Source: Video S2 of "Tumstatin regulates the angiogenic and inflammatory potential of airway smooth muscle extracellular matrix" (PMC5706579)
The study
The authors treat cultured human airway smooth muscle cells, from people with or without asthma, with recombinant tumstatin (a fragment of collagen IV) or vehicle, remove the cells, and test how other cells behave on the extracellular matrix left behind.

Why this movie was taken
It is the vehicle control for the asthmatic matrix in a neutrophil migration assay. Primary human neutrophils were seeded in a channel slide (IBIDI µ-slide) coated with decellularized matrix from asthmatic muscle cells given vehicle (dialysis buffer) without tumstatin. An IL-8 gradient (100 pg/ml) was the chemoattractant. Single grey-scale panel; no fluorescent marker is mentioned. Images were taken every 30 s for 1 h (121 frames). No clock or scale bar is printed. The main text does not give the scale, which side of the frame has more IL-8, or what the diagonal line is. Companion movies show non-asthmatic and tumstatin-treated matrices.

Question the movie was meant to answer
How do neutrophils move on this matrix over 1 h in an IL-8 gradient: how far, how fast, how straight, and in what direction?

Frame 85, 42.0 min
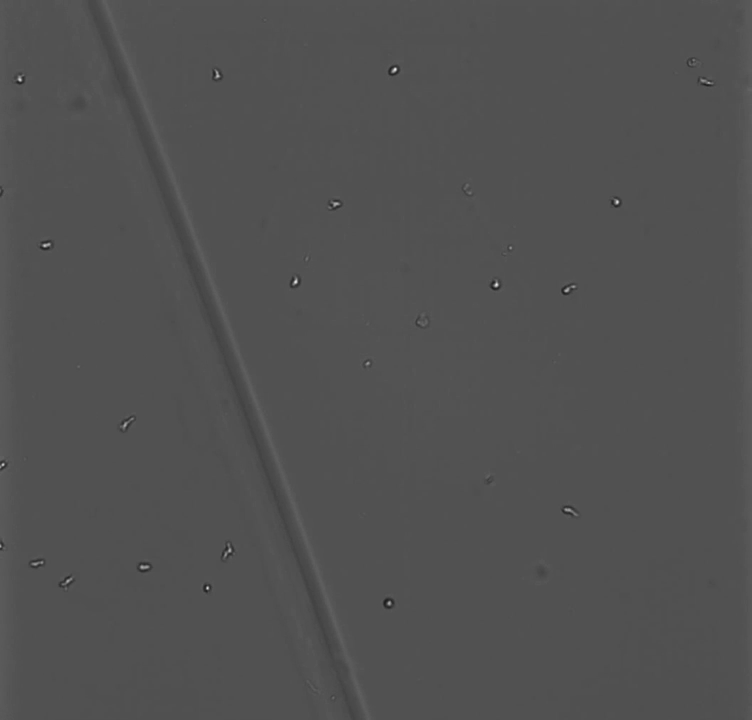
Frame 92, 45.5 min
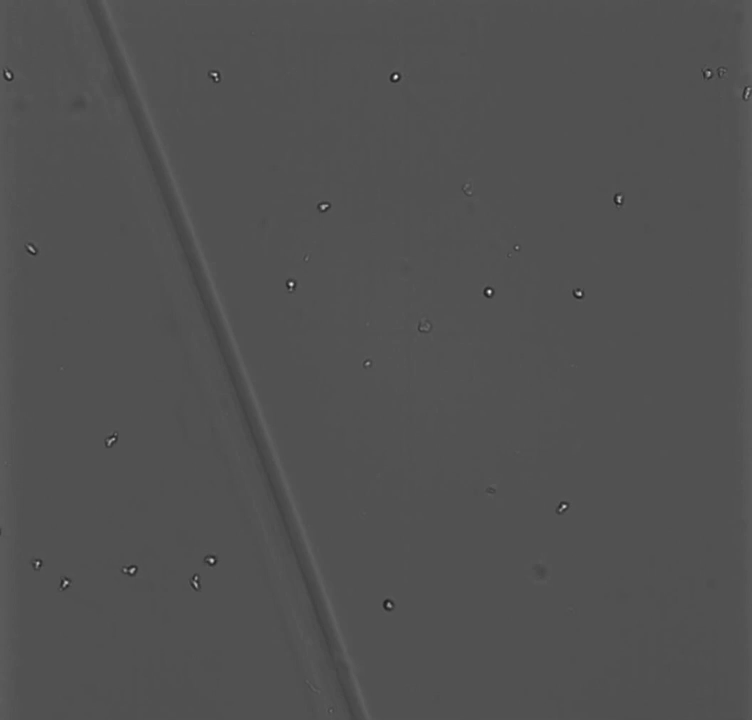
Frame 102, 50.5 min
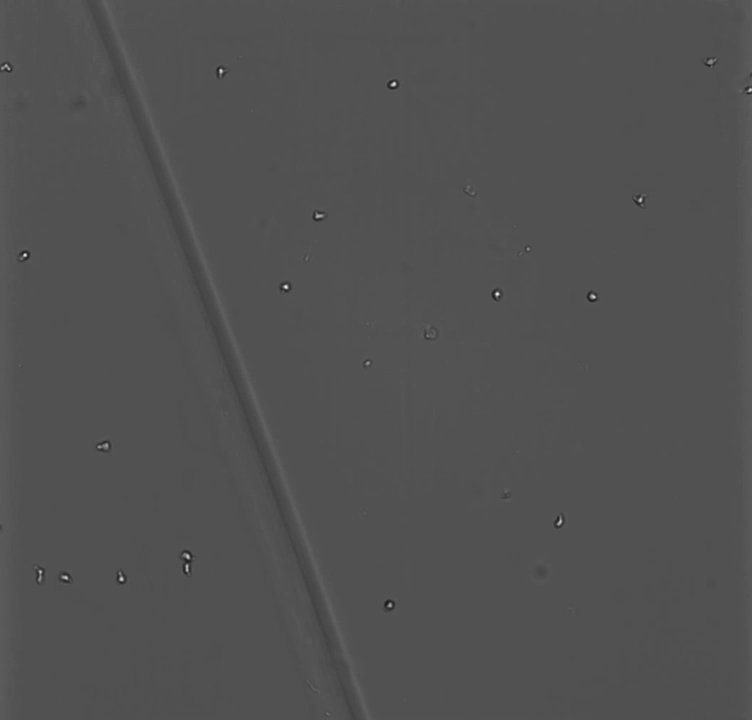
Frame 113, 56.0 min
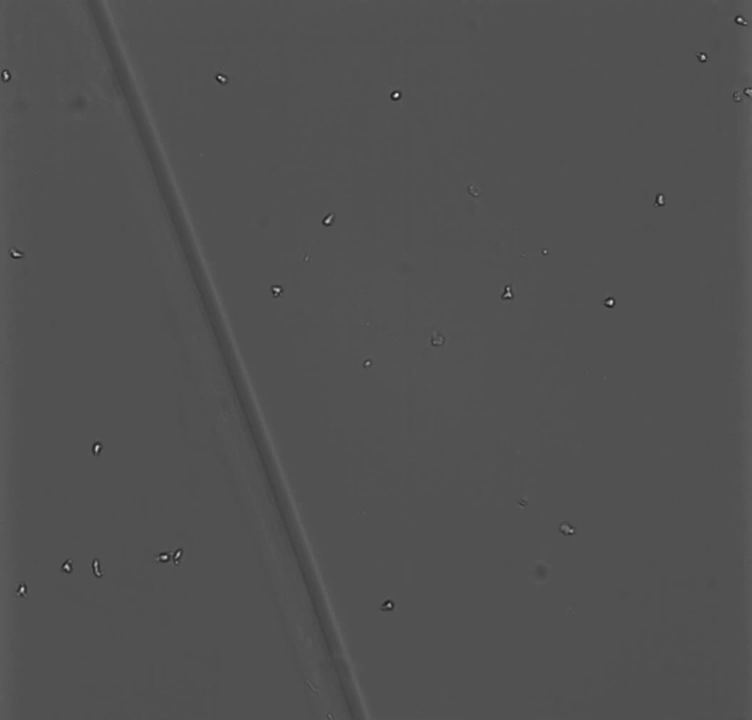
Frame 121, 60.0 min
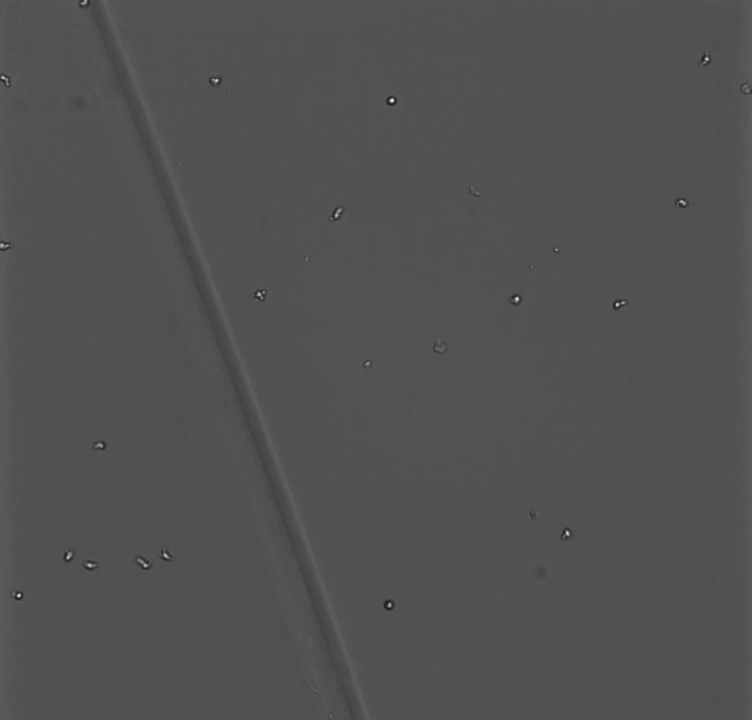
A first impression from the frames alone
A long-distance migrating neutrophil stops abruptly and stays put while still remodelling. The frames show this cell starting on the sparse side, crossing the line and travelling about eleven body lengths away from its start by about 46 min. It then stays within roughly one body length until 60 min, although it continues to elongate, bend and round up. It stops further from mid-field, where drift is expected to be stronger, and a speck higher on the same side slides outward during the first minutes of the stop. Simple drift would predict acceleration there. Inference: the cell switched from travel to firm adhesion, met a stickier matrix patch, or kept its cortex active after losing a dominant front. The earlier notes did not follow this change along one track.

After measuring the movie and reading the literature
A travelling neutrophil parks but keeps changing shape
One white blood cell that had moved about 13 body lengths held its place for the last 14 minutes while still changing shape, but 20 of 22 long-tracked cells in the same movie also pause for at least 5 minutes, so this is ordinary stop-and-go behaviour.

The neutrophil named by the first reader does what was described. It starts right of the diagonal line, crosses it, moves down and left for about 47 min and then holds its place to the end. The track is unbroken, never steps more than 6.4 px, and no other neutrophil comes closer than 67 px, so cells were not swapped. Net speed falls from 3.28 to 0.28 px per frame, with the change at frames 94-95. While parked it bends, forms T-shapes and rounds up.

It is not special. The same cell parked for about 5 min at 30-35 min and left again. In this movie 20 of 22 long tracks pause for at least 5 min, 13 for at least 13.5 min, and 7 park for at least 10 min after long travel; such cells occur in all three companion movies. Of 26 pauses of at least 10 min, 18 ended in departure, 2 ran to the last frame and 6 were unresolved. Its shape when parked matches its earlier run.

The medium moves too. Faint objects drift outward from mid-field. One speck about 80 px above kept drifting during the stop, so the cell probably held against moving fluid. This rests on one tracer, and drift right beside the cell was not measurable. Long pauses in drifting regions are common: in 11 of 13 the cell moved at under 0.3 of the drift, though the definition of a pause makes that partly automatic.

I first suspected that drift carried the cells. The test went against it: the raw correlation of 0.84 across 23 cells vanishes once position is allowed for (partial r -0.08, interval -0.45 to 0.30) and is 0.01 within cells. Carriage is therefore neither shown nor firmly excluded.

I commit to an ordinary stop-and-go pause of unknown cause (about 70%). Firm adhesion, a sticky patch, local loss of drift or loss of a front remain possible. Two neutrophils passed 33 and 58 px from the site without stopping. Integrins and matrix cannot be seen.

The paper plots this track: Supplementary Fig. S2A matches my tracks by eye when scaled by 1.383, and the knot at the end of the upper-left path is this stop. The text does not discuss pauses or drift. Granulocytes that crawl and then arrest on collagen are already published (PMC8819951). What remains new is only the setting, in one cell.

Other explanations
(1) Durable switch to firm adhesion, the first reader's view: about 10%. The stop is unbroken to the end, but 18 of 26 long pauses in this movie ended in departure. Untested by reporter. (2) Local drift near the stop ceased and the cell had been carried: about 8%. For: leftward speed equalled local drift in two runs (-2.73 against -2.62; -2.40 against -2.59). Against: the speck 80 px away continued; the cell's downward motion of 2.19 px/frame had no matching drift; carriage not supported across cells. (3) Stickier matrix patch: about 7%. Two other neutrophils passed within 33 and 58 px without stopping; none crossed the exact spot. (4) Loss of a dominant front with an active cortex: about 5% as the sole cause; may also be how any pause works. For: long-axis order 0.39 against 0.70 in the last run. Against: aspect ratio no lower than in the earlier run, and axis-velocity angle is unchanged (26.5 against 27.9 degrees). (5) Identity swap, stage or focus change: under 1%.

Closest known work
Nearest: PMC8819951 (passages opened): granulocytes in a flow chamber on collagen crawl, then slow down, spread and arrest. Same: crawl then arrest on a matrix protein. Differs: whole blood, thrombi, imposed flow, cells spread; here purified neutrophils on smooth muscle matrix, cell stays compact. Left as new: only the setting, plus one cell's shape record while parked. PMC11552338 (passages opened): neutrophil motion in flow chambers, direction and rolling depend on shear and matrix. PMC5747518 (passages opened): T cells pause spontaneously without contacts, linked to calcium; different cell type. PMC4334969 (passages opened): paused and moving T cells, passive particles used to measure drift; in tissue. PMC2835765 (abstract opening only): two-mode walk of mammary cells.

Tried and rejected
Carriage by drift as the cause of travel: dropped, partial r -0.08 and within-cell r 0.01 despite raw r 0.84. Rounding as hallmark of the stop: rejected, earlier run equally compact. Contact as trigger: rejected, nearest neighbour at least 114 px. Matrix patch: weak test, no support. Fainter tracers near the stop: only the speck at y about 365 moved coherently over a long path; the others were short, fixed or at the edge. Plain high-pass tracking lost the cell on the diagonal line; median subtraction fixed it.

